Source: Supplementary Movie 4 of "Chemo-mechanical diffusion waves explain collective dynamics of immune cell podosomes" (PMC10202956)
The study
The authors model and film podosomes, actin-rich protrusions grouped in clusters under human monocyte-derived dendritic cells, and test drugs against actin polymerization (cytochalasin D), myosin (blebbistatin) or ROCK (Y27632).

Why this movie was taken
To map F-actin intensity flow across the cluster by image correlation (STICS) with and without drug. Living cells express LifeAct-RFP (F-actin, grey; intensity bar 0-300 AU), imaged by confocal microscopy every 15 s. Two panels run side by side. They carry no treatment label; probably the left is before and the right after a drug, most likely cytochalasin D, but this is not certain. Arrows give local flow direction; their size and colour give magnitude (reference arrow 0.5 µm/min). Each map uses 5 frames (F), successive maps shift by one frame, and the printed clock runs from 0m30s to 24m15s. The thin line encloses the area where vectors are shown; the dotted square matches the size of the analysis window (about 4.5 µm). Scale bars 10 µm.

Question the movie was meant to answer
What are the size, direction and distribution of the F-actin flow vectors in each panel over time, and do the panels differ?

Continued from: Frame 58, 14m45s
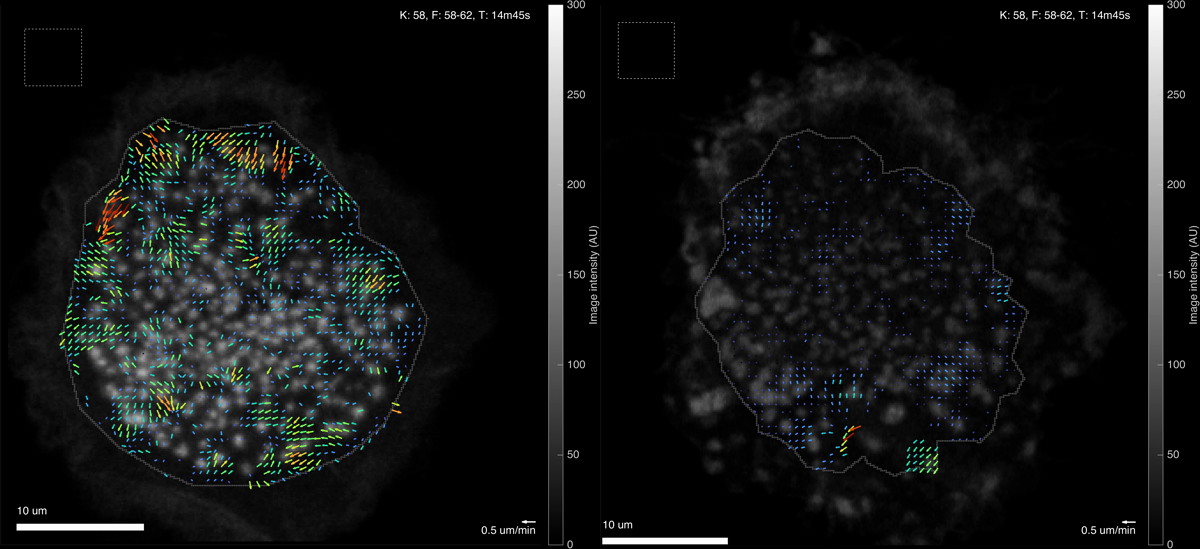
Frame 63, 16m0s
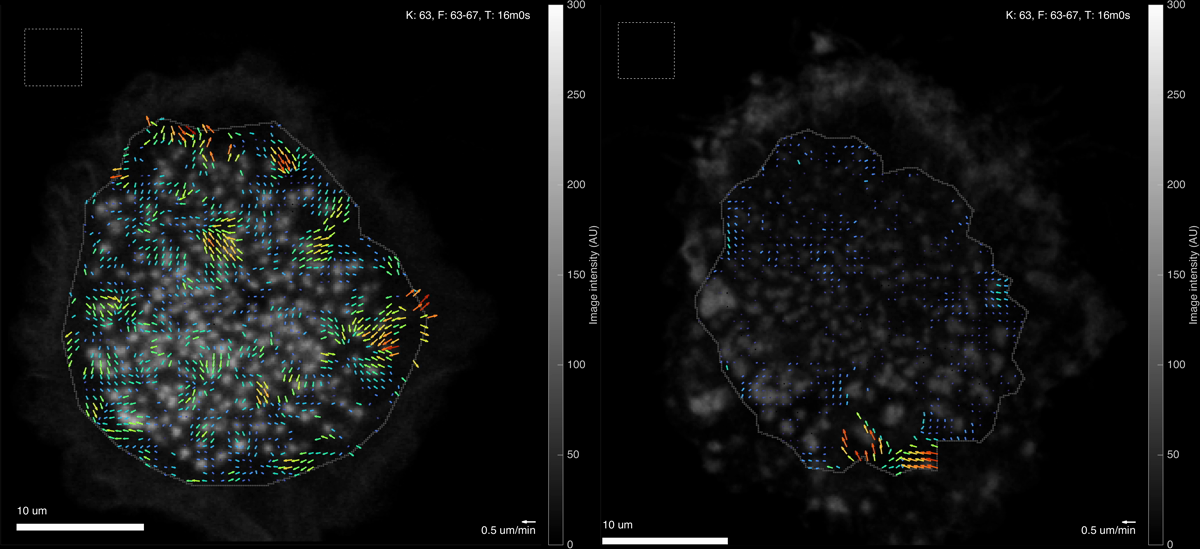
The left cluster retreats from its right side while its actin reorganizes inside the crowded region. A fan of fast vectors opens at the dense centre's left border by 15m0s, contracts by 15m15s and is nearly gone by 15m45s. Its cores remain crowded, so neighbouring podosomes probably changed height or shifted briefly as linking filaments rebalanced. Fast upper-margin flow meanwhile moves toward the upper-right shoulder and weakens by 16m0s. On the right flank, actin drops to roughly half by 16m0s as podosomes dim and disappear, and from 15m45s a new fan builds at that withdrawing border. Dissolving cores there would give vectors this form without any podosome travelling. Left-flank bursts come and go, and another patch appears among podosomes above the centre.

In the right recording, the lower burst rebuilds by 15m15s rather than continuing to shrink, and stays fast and variably angled through 16m0s, around a diffuse actin patch. A neighbouring bottom-edge patch fades by 15m45s, then returns aligned along the margin. Local actin remodelling there is thus sustained, although bright actin crossing the outline may contribute. The interior cores stay nearly still at about half their original contrast.

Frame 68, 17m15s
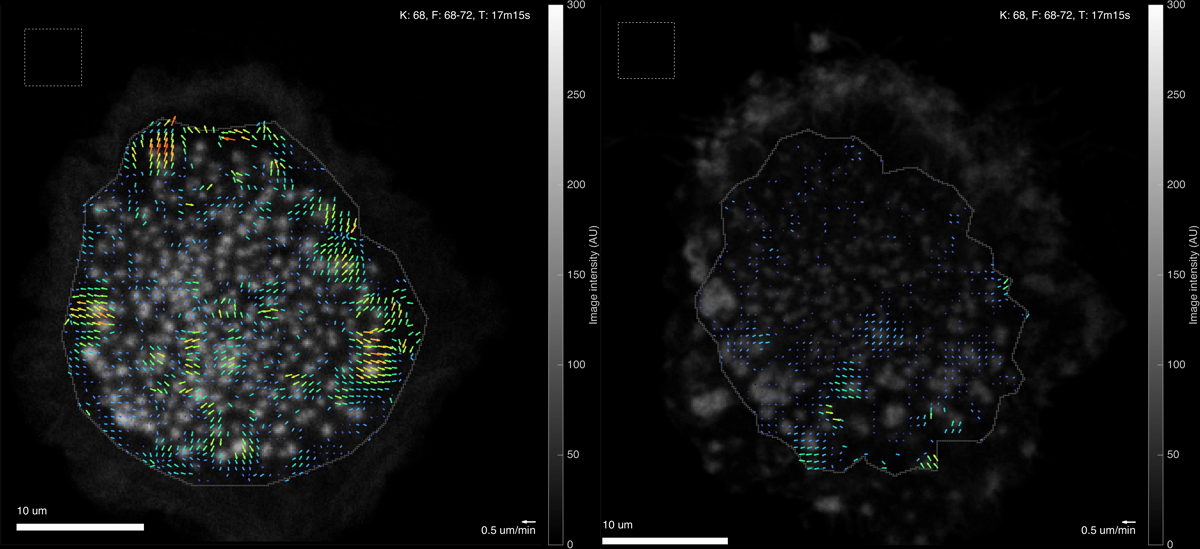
The left cluster's actin movement leaves the interior and concentrates at the flanks. The patch above the dense centre peaks at 16m15s and is gone by 16m45s. As it fades, aligned flow rises on the left flank, peaks around 16m45s-17m0s and then weakens, while the upper-right shoulder patch strengthens and then extends down the flank. The right-flank fan loosens, then returns by 17m15s as flow more nearly parallel. That border stays podosome-poor, with a few bright cores beneath the new flow, so it is probably still remodelling, by changing core growth or tension, rather than being pulled steadily one way. Interior cores stay crowded but distinct, which suggests that the burst passed without dismantling them.

In the right recording, the bottom-edge patch fades by 16m30s, and its faster neighbour holds until 16m45s, then collapses within one 15 s step. One image pair probably dominated its last phase, so a brief brightness change or displacement could explain it. The weak flow left behind reaches slightly farther inward, among broad actin bodies that have replaced most of the lower cores. The small interior cores hold position but are now below half their opening contrast.

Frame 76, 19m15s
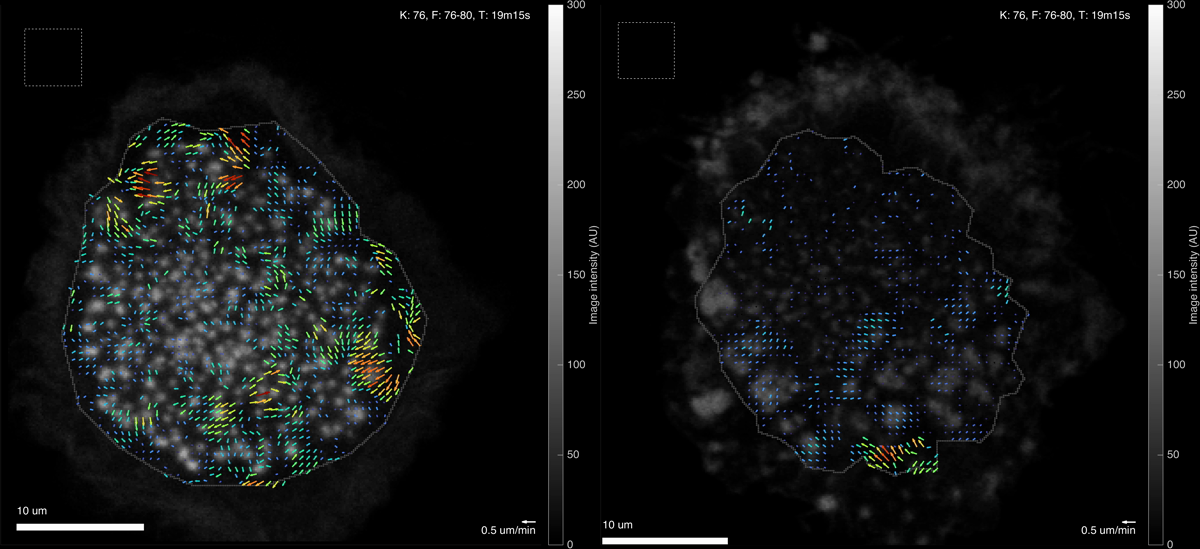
The left cluster's actin quietens, then remobilizes first within the crowded region and afterwards at its edges. The right-flank and upper-left bursts subside by 18m0s. A band of aligned flow then appears along the dense centre's right border at 18m15s-18m30s, with a smaller patch at its upper border, and both largely vanish by 19m0s. Cores there stay crowded, so a row of podosomes probably changed in sequence, by brightening out of step or by shifting briefly as linking filaments rebalanced. Flow then surges at the top, upper-left and right flank. The right-flank flow returns at a new angle after a real lull, in maps sharing no images, which supports repeated remodelling at that border.

In the right recording, vectors curl tightly in the lower cluster at 18m0s-18m15s, at left-panel speeds, then collapse by 18m30s as bottom-margin flow builds and persists. The curl lies clear of the outline and beside a diffuse actin patch, between larger bright bodies, so one patch changing shape or brightness fits better than drift. Podosomes no longer fill this zone. Weak interior flow spreads slightly; the remaining small cores stay put but have lost more than half their contrast.

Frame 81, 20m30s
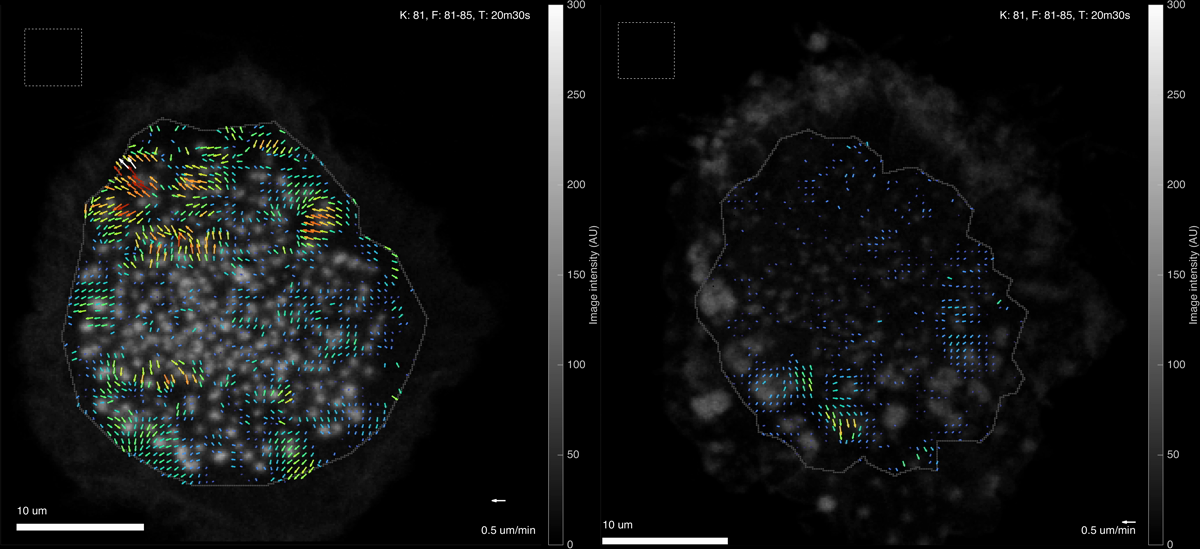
The left cluster sustains its strongest movement at the upper-left margin while its right flank quietens. Upper-left flow persists in every map, mostly directed outward, and intensifies by 20m15s-20m30s. The first and last maps share no images, and cores lie beneath part of the patch, so one flicker cannot explain it. A band of fast vectors also appears along the crowded region's upper border from 20m15s. The number of cores between these two patches does not fall, so the flow probably reflects podosomes changing in brightness and perhaps shifting slightly, rather than a group leaving. By 20m30s, bursts also arise at the upper-right shoulder and lower-left of the centre, which itself stays crowded and quieter.

In the right recording, bottom-edge flow shrinks and nearly vanishes by 20m15s. Aligned flow then builds farther inward, clear of the outline, in the dim space between broad actin bodies and over a diffuse patch. It probably marks slow remodelling of those bodies rather than podosomes being released. The small interior cores hold position but have faded to about two-fifths of their opening contrast.

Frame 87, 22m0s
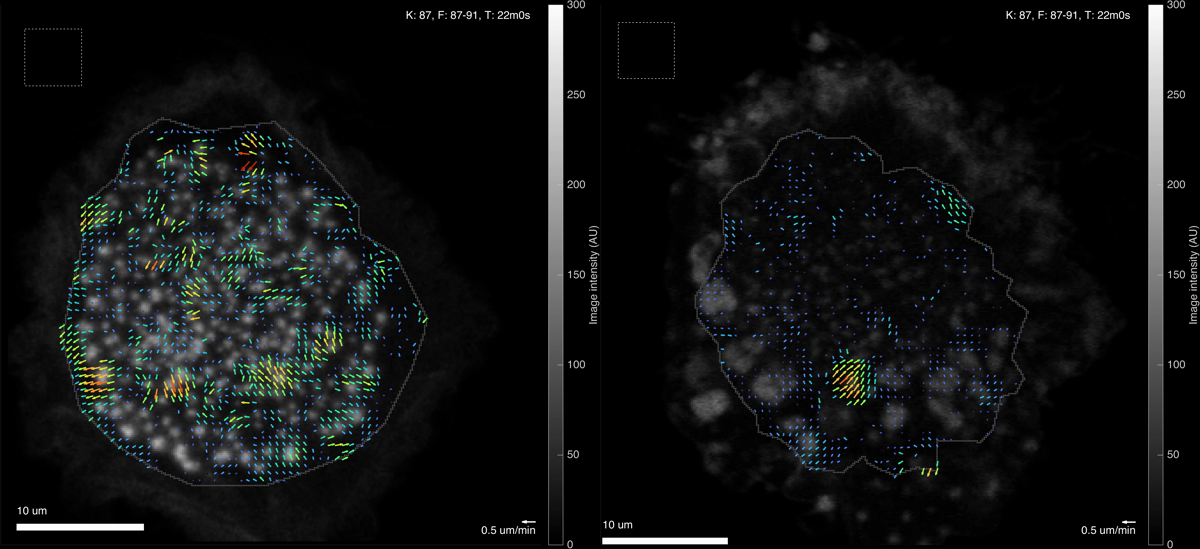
The left cluster's upper podosomes reorganize in place as the fast flow there dies away. Flow along the crowded region's upper border peaks at 20m45s, directed outward, and fades by 21m15s. Upper-left flow moves to the top and fans there until 21m30s, then shrinks. By 22m0s cores above the crowded region look more evenly spaced, but their number barely changes. Of the 37 detected there, about half can be followed from 20m30s, moving only about 0.2 µm, and the others first appear inside the zone; none is seen crossing in. Core turnover and brightening therefore explain the evening-out better than podosomes drawn or released outward. Smaller bursts follow at the lower-right margin and right flank, then at the lower-left flank and among lower cores.

In the right recording, lower flow dips, then curls around a diffuse, dim actin patch by 21m15s-21m30s and straightens slightly farther inward by 22m0s. The 21m0s and 22m0s maps share no image pair, so this is sustained local change at left-panel speeds, probably of one actin structure moving or changing brightness. It sits among broad bright bodies where the small cores have gone; the faint interior cores stay put.

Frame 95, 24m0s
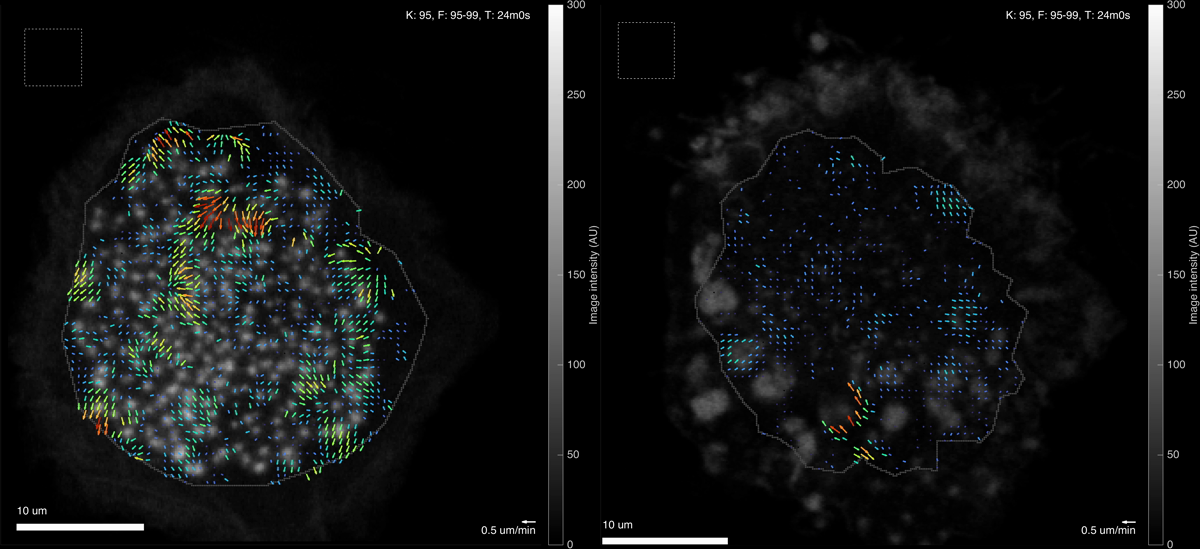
The left cluster remobilizes its upper interior, where actin movement persists but turns, instead of ending in one burst. The lower patches fade, and flow at the upper-left margin spreads in among podosomes by 23m0s. It then shifts toward the upper centre and fans there by 23m45s-24m0s, as a second band strengthens along the crowded region's left border. The 23m0s and 24m0s maps share no image pair, so neighbouring cores are changing over more than one step. Across the same zone the number of detectable cores drops by about a quarter, so dissolving or dimming podosomes probably contribute, with filament tension possibly rearranging those that remain. Lower-central cores look crowded again.

In the right recording, lower flow shifts toward the margin, peaks at 22m45s, collapses, then returns as an arc that breaks up by 24m0s. Vectors are missing inside the arc, making its speeds less secure. The arc borders a diffuse actin patch among blobs 2-4 µm across, much larger than the left cores. Interior cores remain faintly visible at about a third of their opening contrast. Their quiet may therefore partly reflect weak signal, as well as suppressed movement.

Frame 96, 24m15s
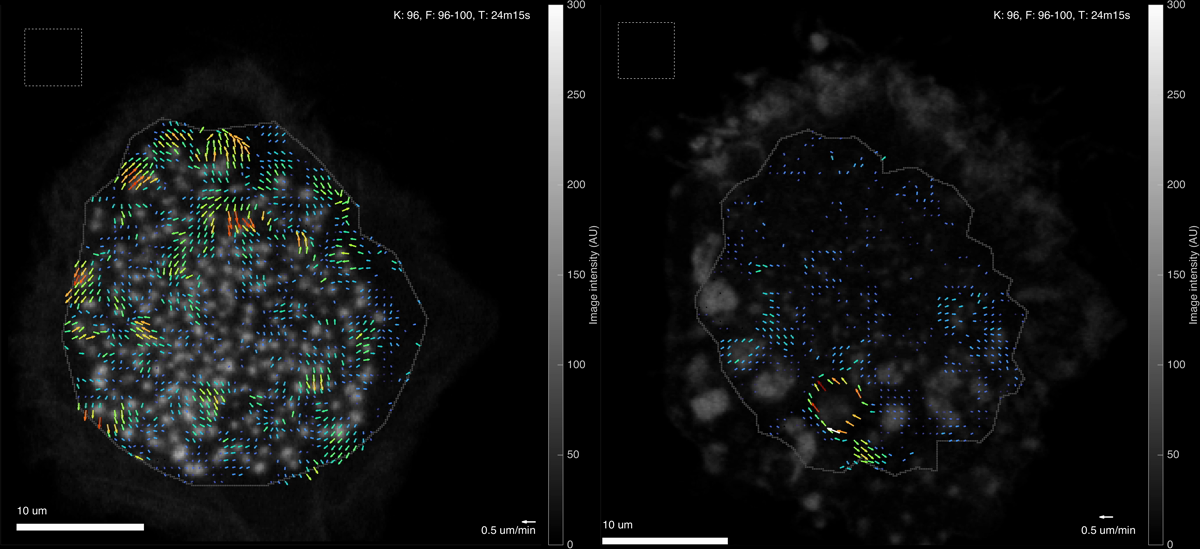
The left cluster's upper-interior actin movement wanes as flow picks up at its upper margin. Within one 15 s step, the fan above the crowded region shrinks to a few fast vectors and the left-border band weakens, while aligned patches strengthen at the upper left and top. The cores keep their pattern. However, the maps share four of five images, so one changed image could account for much of this. This final podosome pattern matches the pattern with which the right recording opened, far better than any earlier left pattern does. Both panels therefore show the same cell, and the right recording began only a minute or two after the left ended.

In the right recording, the broken arc becomes a nearly closed ring around a dim, diffuse actin patch with no vectors inside. Its width, about 4 µm, nearly matches the analysis window, so one changing actin structure or failed correlations could produce it. The speeds there are therefore insecure. Elsewhere flow stays weak, so the main contrast holds to the end: recurrent, shifting movement across the cluster before the break, and mostly still, fading cores with local activity around actin blobs after it. The order is now clear; the treatment remains unproven.

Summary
One dendritic cell grips its substrate through a cluster of podosomes and is filmed twice. The left recording's last podosome pattern matches the right's first (correlation 0.72; mirrored controls 0.10), so the right began a minute or two later. In other work, Arp2/3-driven polymerization builds F-actin cores and myosin-bearing filaments link neighbours.

In the left recording actin changed throughout, in patches a few micrometres wide that mostly lasted about a minute, with no cluster-wide stream. Podosomes turned over within minutes, and the cluster emptied and refilled locally: its upper-right shoulder lost cores by about 9m45s, regained them by 13m15s, and its right flank withdrew by 16m0s. Radial fans at 14m0s and 16m0s accompanied core loss.

In the right recording flow had nearly stopped by 1m15s. Cluster F-actin was already falling and the smooth margin was breaking up by 2m30s. Interior cores stayed put and kept their number to about 13m30s, but at about half their opening contrast. In the lower cluster, cores gave way to blobs 2-4 µm wide, where fast local flow recurred (10m15s, 13m30s, 18m15s, 24m15s).

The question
The movie answers it partly. The panels clearly differ. Left vectors average about 0.2 µm/min; only about 5% exceed roughly 0.35 and under 1% reach the 0.5 reference. They lie across the whole cluster, align within patches and change direction within minutes. Right vectors are sparser and slower, except in the lower cluster among blobs.

Much of the left flow is probably intensity change rather than travelling podosomes. Cores beneath fast vectors moved about 0.17 µm/min, hardly more than those beneath slow ones (0.14), although arrows hide many cores in the fastest patches. Local F-actin fluctuated by about 8% in the left and 2% in the right. This agrees with earlier work in which core movement explained only part of the flow (PMC5062568).

The strongest comparison is 1m15s-5m30s, when right cores are still distinct and as numerous as at the start. Later quiet may partly reflect lost signal, and the final ring may be a correlation failure. The sequence supports before and after, but one unlabelled cell cannot identify the drug.

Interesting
1. Right interior contrast falls to about a third while blobs appear. F-actin may collapse into aggregates as cores disassemble. Cytochalasin B turned the cortex and adhesions of fibroblasts into actin patches within 30 min (PMC4847871), so a cytochalasin fits. I am confident of the change, not the cause. Bleaching is a poor explanation unless illumination changed: the left cluster lost only about 14% over its 24 min, and bleaching cannot make blobs. Test with labelled drug and vehicle controls, phalloidin, and vinculin staining.

2. Right flow collapses while core number is intact, though brightness is already falling. Podosome turnover also slows: the pattern's four-minute correlation is 0.81, against 0.37 on the left. Lateral redistribution and turnover may need ongoing polymerization more than core survival does. Moderately sure, since the drug and its timing are unknown. Test by imaging through addition and washout, with FRAP.

3. Left fans coincide with podosomes disappearing at the border. Dissolving cores may create the vectors, or losing a neighbour may unbalance filament pull and then remove others. Tentative, because STICS cannot separate these. Test by ablating one podosome while imaging myosin IIA and tracking neighbours, with and without blebbistatin.

